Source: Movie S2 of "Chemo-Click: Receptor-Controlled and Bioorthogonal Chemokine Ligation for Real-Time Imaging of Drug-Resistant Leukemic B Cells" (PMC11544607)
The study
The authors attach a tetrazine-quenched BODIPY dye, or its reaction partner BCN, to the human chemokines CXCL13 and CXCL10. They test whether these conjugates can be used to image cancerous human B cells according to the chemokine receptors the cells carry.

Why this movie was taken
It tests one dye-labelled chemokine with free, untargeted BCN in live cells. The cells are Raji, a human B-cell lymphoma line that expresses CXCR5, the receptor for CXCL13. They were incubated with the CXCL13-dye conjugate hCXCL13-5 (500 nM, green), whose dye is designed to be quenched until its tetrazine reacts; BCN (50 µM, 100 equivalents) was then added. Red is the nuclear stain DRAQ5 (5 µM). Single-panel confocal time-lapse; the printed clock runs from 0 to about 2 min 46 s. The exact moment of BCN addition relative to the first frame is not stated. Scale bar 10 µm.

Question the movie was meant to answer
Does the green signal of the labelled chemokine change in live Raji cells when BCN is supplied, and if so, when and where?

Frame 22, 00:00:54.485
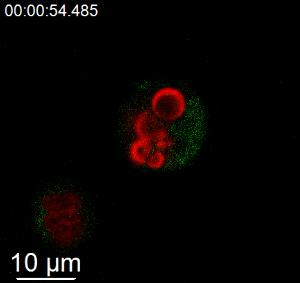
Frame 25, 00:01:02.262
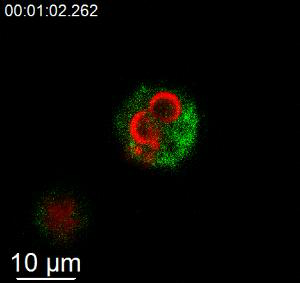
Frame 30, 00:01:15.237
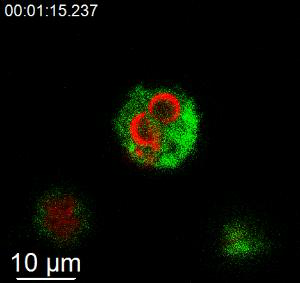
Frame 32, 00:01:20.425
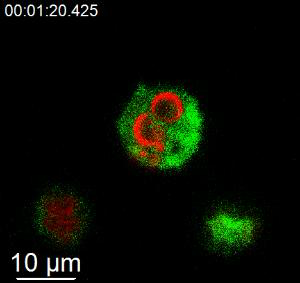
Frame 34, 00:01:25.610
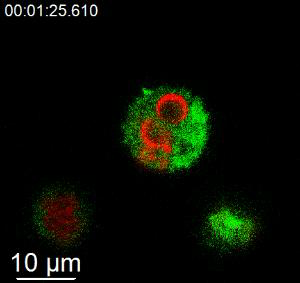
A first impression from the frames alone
The strongest turn-on is in a cell with apoptotic nuclear morphology. The cell with separate, intensely DRAQ5-stained spheres becomes far brighter with hCXCL13-5 than the intact cell, which brightens over the same half minute. Dying cells often have altered membranes and can take up probes without a receptor, so labelling in this field may track cell condition as much as CXCR5. The shared timing argues that BCN delivery is not what differs; probe loading, retention or environment probably is. There are only two cells with a visible pre-turn-on state, and the section depth differs.

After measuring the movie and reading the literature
One cell with shattered nucleus lights up strongly
In a movie meant to show a chemokine probe lighting up live lymphoma cells, the one cell (of three) whose DNA lies in separate balls brightens 6 to 17 times more than its one normal-looking neighbour, but a third cell of unknown condition is about as bright, so the movie cannot say whether dying is the reason.

No death marker, receptor block or population of classified cells exists for this movie, so whether dying causes the bright signal is untested. What can be counted is small: three cells, one with a broken-up nucleus, one intact, one unclassifiable.

A chemokine probe should light a cell according to its receptor. Here the cell with DNA in separate ring-like balls, the look of a nucleus breaking up, brightens far more than its one intact neighbour. The increment is about 11-fold for the brightest pixels, 17-fold for mean cytoplasm and 6-fold for the whole cell. The gap survives in frames where the intact nucleus has returned to its starting area after a focus shift. Before BCN the cells differed only 1.3 to 1.6-fold, so section geometry is unlikely to be the main cause, although that faint signal may be mostly autofluorescence. Both reach half-rise within about four seconds of each other. BCN arrival is therefore shared; I infer, but cannot show, that probe load, retention or environment differs.

The third cell counts against the headline. It drifts in bright and exceeds the fragmented cell in 24 of 38 frames, although the fragmented cell is higher at the early peak. Only its cap is in focus, so its nucleus cannot be judged. Of two bright cells, one is visibly abnormal.

Death is plausible but unproven even for that one. The spheres stain intensely, yet the cell is large and round, also in the paper's brightfield inset. Green fills the cytoplasm and does not peak at the edge. That fits a leaky cell, but it differs from the surface binding known for other chemokines, and intact cells given free dye fill in the same way. Ordinary variation is at least as likely: the authors' Raji histogram is one peak about a decade wide.

No other movie shows a fragmented nucleus, so repetition is not testable.

The paper prints this very field as Figure 3c, as evidence of activation in CXCR5-positive cells, with no comment on the nucleus in the passages found and no viability dye in the methods read. Ordinary-looking Raji cells also turn on, so the probe's function is not in doubt; only the choice of illustrative cell is.

The nearest published result is receptor-independent binding of other chemokines to necrotic cells; a dye-labelled peptide behaves similarly. All that would be new is CXCL13 and a cytoplasmic pool. The decisive test is annexin V plus an impermeant dye across many cells, with CXCR5 blocked.

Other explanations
1. Ordinary cell-to-cell spread in receptor, size or uptake, with the abnormal nucleus a coincidence. For: the third cell is as bright; the 440 nM Raji histogram is one broad peak about a decade wide with no separate bright group; about three-fold spread (28-84) among 5 WSU-NHL cells in Movie S3. Against: a 6-17x gap is at or beyond the edge of that width. About 40%, slightly ahead of cell death.
2. The intact cell is an unusually poor responder. For: 2 of 3 cells are bright. Against: no reference population in this movie. About 10%; overlaps rival 1.
3. Section depth and a thin cytoplasmic rim. For: the intact nucleus fills about 70% of its section and focus moved; the gap falls from 17x to 6x depending on how cytoplasm is sampled. Against: the gap persists at matched depth, and pre-BCN signals differed only 1.26-1.55x, although that signal may be largely autofluorescence (similar faint green without chemokine). About 10% as main cause; likely contributes.
4. A large multinucleate or mitotic-failure cell rather than a dying one. For: 16 µm, not shrunken. Against: smooth, unequal, intensely stained ring-like spheres. About 5%; not separable without a death marker.

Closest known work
Nearest: PMC8213124 (opened by keyword). Many human chemokines bind phosphatidylserine; CCL11 and CXCL11 bind necrotic CHO-745 cells at least 100-fold more than live cells, without their receptors. Same idea: dying cells take chemokine independently of receptor. Differs: surface binding, other chemokines, other cells. CXCL13 was not found in its text; its supplementary table of 21 chemokines was not seen. What is left as new: only the possibility that a CXCL13 conjugate does this, and inside the cytoplasm; the movie does not establish it.
PMC8110618 (opened by keyword): a cyanine-labelled octreotate binds dead cells, not blocked by unlabelled ligand. Differs: dye and ligand.
PMC9456247 (opened, no keyword match; only its title and search opening read).
PMC5590996 and PMC1177984 (not opened; abstracts): apoptotic nuclear shape in MCF-7; C-reactive protein binding only to membrane-permeable late apoptotic cells.
PMC11544607 (source paper, opened): prints the cell without comment found.

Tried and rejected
- Saturation and display settings: few saturated pixels, and all cells share one display.
- Depth as the whole explanation: gap persists at matched depth.
- First masks included scale-bar text; replaced.
- Surface rim labelling (phosphatidylserine type): not seen; this counts against direct transfer of the published mechanism.
- Intact cells elsewhere: MCF-7 cytoplasm varies about 1.4x (62-83). In S3 the brightest of 5 WSU-NHL cells has the dimmest CellMask outline (109 against 137-181); one cell, no evidence of death. S4 Raji cells show only weak green (top-300 2-9), but with a different partner and display.
- One measurement failed: the first S4 script crashed on an empty mask and was redone with simple boxes.
- Counting DNA spheres by threshold was unreliable because touching spheres merge (3 objects, then 1); the fragmentation claim rests on the pictures.
- Literature searches on CXCL13 with apoptotic cells and on tetrazine-BODIPY dead-cell labelling gave no direct match.

